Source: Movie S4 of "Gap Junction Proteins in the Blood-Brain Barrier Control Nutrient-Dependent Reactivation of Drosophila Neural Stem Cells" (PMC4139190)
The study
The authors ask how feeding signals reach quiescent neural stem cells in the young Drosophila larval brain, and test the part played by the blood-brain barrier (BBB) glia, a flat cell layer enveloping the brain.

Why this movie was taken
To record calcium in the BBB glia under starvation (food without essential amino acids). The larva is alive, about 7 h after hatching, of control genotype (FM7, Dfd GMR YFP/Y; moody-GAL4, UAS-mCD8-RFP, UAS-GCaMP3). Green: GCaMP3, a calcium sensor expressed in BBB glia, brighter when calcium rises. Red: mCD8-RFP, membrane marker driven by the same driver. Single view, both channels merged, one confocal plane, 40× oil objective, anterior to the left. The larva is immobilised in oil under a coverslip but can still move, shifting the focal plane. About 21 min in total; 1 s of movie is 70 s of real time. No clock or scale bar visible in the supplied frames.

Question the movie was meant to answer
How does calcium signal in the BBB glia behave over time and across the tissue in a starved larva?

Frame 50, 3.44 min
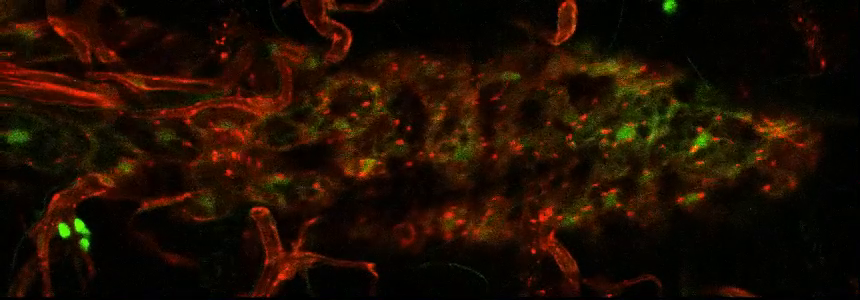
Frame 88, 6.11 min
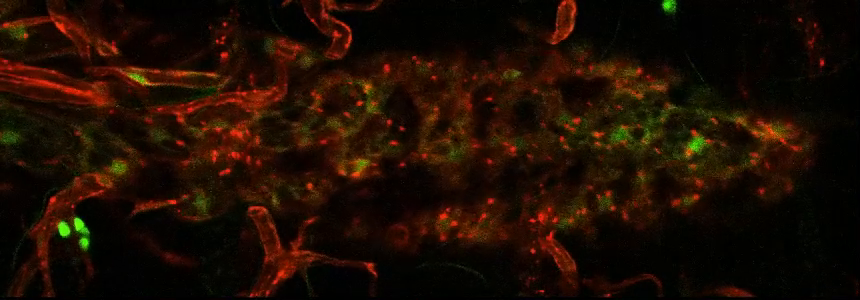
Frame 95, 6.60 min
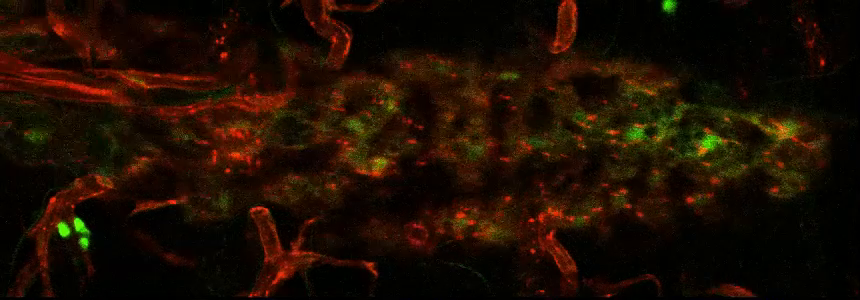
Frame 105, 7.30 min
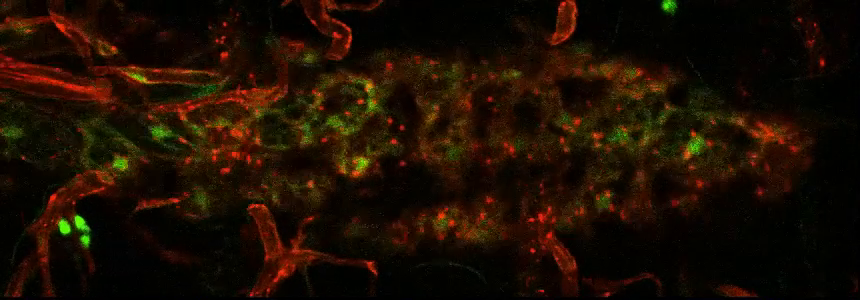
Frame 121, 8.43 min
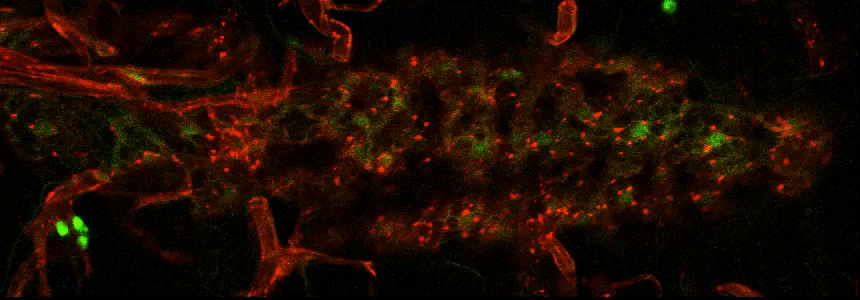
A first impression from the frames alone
A missed anterior event at about 5.3 min that leaves out the nerve-sheath cell. At 5.34 min GCaMP3 is clearly raised in a small area at the end of the thick anterior nerve bundle and in the mesh around a dark gap beside the nerve root. The bundle-tip glow is absent at 4.78 and 5.97 min. The nearby sheath cell, bright at 4.78 and again at 5.97 min, is dim at 5.34 min. The notes call the sheet low from 5 to 6 min and group the sheath cell with forward glia. This event suggests a separate anterior group, possibly out of phase with the sheath cell. Bundle and root outlines look similar in the three frames, but the glow is hazy and a small depth change could contribute.

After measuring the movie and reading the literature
One brief local calcium flash near nerve roots
In one starved fly larva, a small patch of brain-surface glia at the front of the nerve cord flashed with calcium once for a few seconds while a neighbouring nerve-sheath cell stayed quiet, which is one of many uncoordinated local pulses of the kind the authors already described and partly plotted.

Blood-brain barrier glia of fed larvae pulse together; in starved larvae that unison is lost. The question was whether a flash at 5.34 min marks a separate anterior group out of step with a nerve-sheath cell. The movie offers one starved larva and one such event, so cause, cell identity and repeatability are untested.

The flash is real. At frame 77 the calcium signal at the end of the thick nerve bundle jumps from 30 to 69 while the membrane marker changes by 3% against baseline, and it is almost gone two frames later. That spot does it once in 300 frames. Mesh, left-edge, root, mid and streak sites gain 61-88% green within the same three frames, with 5-18% red. The sheath cell stays at its floor, between pulses at frames 67 and 86-88. Red structure matches as well at frame 77 as in nearby frames without a glow, and the same test flags a true focus loss at frame 62. 

The grouping is weaker. Mesh and root had also been bright at frames 66-71, together with the sheath cell. With a strict list the sheath cell is active in 3 of 8 anterior events, where chance gives 4.4 with a range of 2-6; a looser list gave 7 of 10 against 6.9. Neither coupling nor opposition is shown. Whether the tip alternates with it cannot be asked, because the tip fires once.

Local pulses are the rule in this larva. Frames 1-150 hold up to 155 small clusters of rising calcium; this one covers 28 tiles, the largest 75. The gap-junction mutant looks alike (143, largest 36), while the fed larva has bursts up to 487 tiles. Some counted clusters coincide with focus slips, so the number is an upper figure. I infer one local pulse shared by a few neighbours. A tile-by-tile test hinted at a wave leaving the bundle tip, but site by site the order vanishes without the tip (rank correlation 0.00), so I drop that claim.

The paper says starved cells show individual unsynchronised pulses. Box D in Figure 6C' lies on this root spot, and the tallest peak of its trace, near 325 s, matches my peak at 329 s. The tip and sheath cell are in none of the boxes, including the 20 in Figure S6D. Panels 5E and 6D appear to show identical curves, so I used the movies instead.

What would change this: repeated tip-first events in several starved larvae, recorded faster and with cell outlines, in which the nerve-sheath cell is consistently left out.

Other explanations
1. Depth or sideways shift: about 4%. Against: steady registration, red pattern and fixed green cells, and the tip never approaches this value in the many real slips. For: mesh red +12%, left-spot red +18%, tip pattern 0.910 at frame 78. The left spot's usual slope (1.27) predicts about +23% green from its red, against +79% seen.
2. A fixed anterior group in antiphase with the sheath cell: about 5%. Against: joint firing near frames 39-42, 66-68 and 98-105, and counts within chance. For: 3 of 8 is below the chance mean of 4.4. Tip-sheath alternation cannot be tested: the tip fires once.
3. Sheath cell silent because refractory after its pulse at 67: about 10% as a contributing cause. Against: it peaked 7-8 frames apart elsewhere (35/42, 59/67, 122/129); the flash came 10 frames after. 
4. Tip glow is a separate bright cell passing through the plane: about 5%. It would not explain the other sites rising in the same 8 s.
5. Outward spread from one source at the bundle, as an added feature: about 12%. Tiles gave Spearman 0.76 (51 tiles), but tiles within one cell are not independent; by site it is 0.30 for 7 sites and 0.00 for 6 sites without the tip (permutation p 0.59). Most sites already rise at frame 77. The test therefore came out against it.

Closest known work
PMC4139190 (opened; source, nearest): same movie, same class of unsynchronised pulses under starvation, and the root-spot part of this event in Fig. 6C'' D. Left as new: only the single tip flash and the sheath cell's absence from it, 1 event in 1 larva.
PMC11696257 (opened, in part): larval fat body shows local calcium waves from several independent pacemakers as well as global waves. Differs: fat tissue, AKH-driven, repeated.
PMC4980486 (not opened; abstract opening only): slow InsP3R-mediated intercellular calcium waves in stressed wing discs. Differs: tissue and stimulus.
PMC7721441 (not opened; abstract opening only): spontaneous microdomain calcium transients in Drosophila astrocytes. Differs: inner glia, subcellular.
Seven searches found no paper on calcium in nerve-sheath glia at larval nerve roots; this covers only openly licensed titles and abstracts.

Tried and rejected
Focus slide or drift as the cause (rejected). Duplicate frames (none). Antiphase of sheath and anterior sites (within chance). Refractory sheath cell (disfavoured). Wave from the bundle tip (tile test positive; site test negative). Event in the 20-box set of Figure S6 (area not boxed). Fed-larva bundle tip as control: it rose only 28 to 35 while mid-cord green rose 18 to 43, so it does not settle the matter.

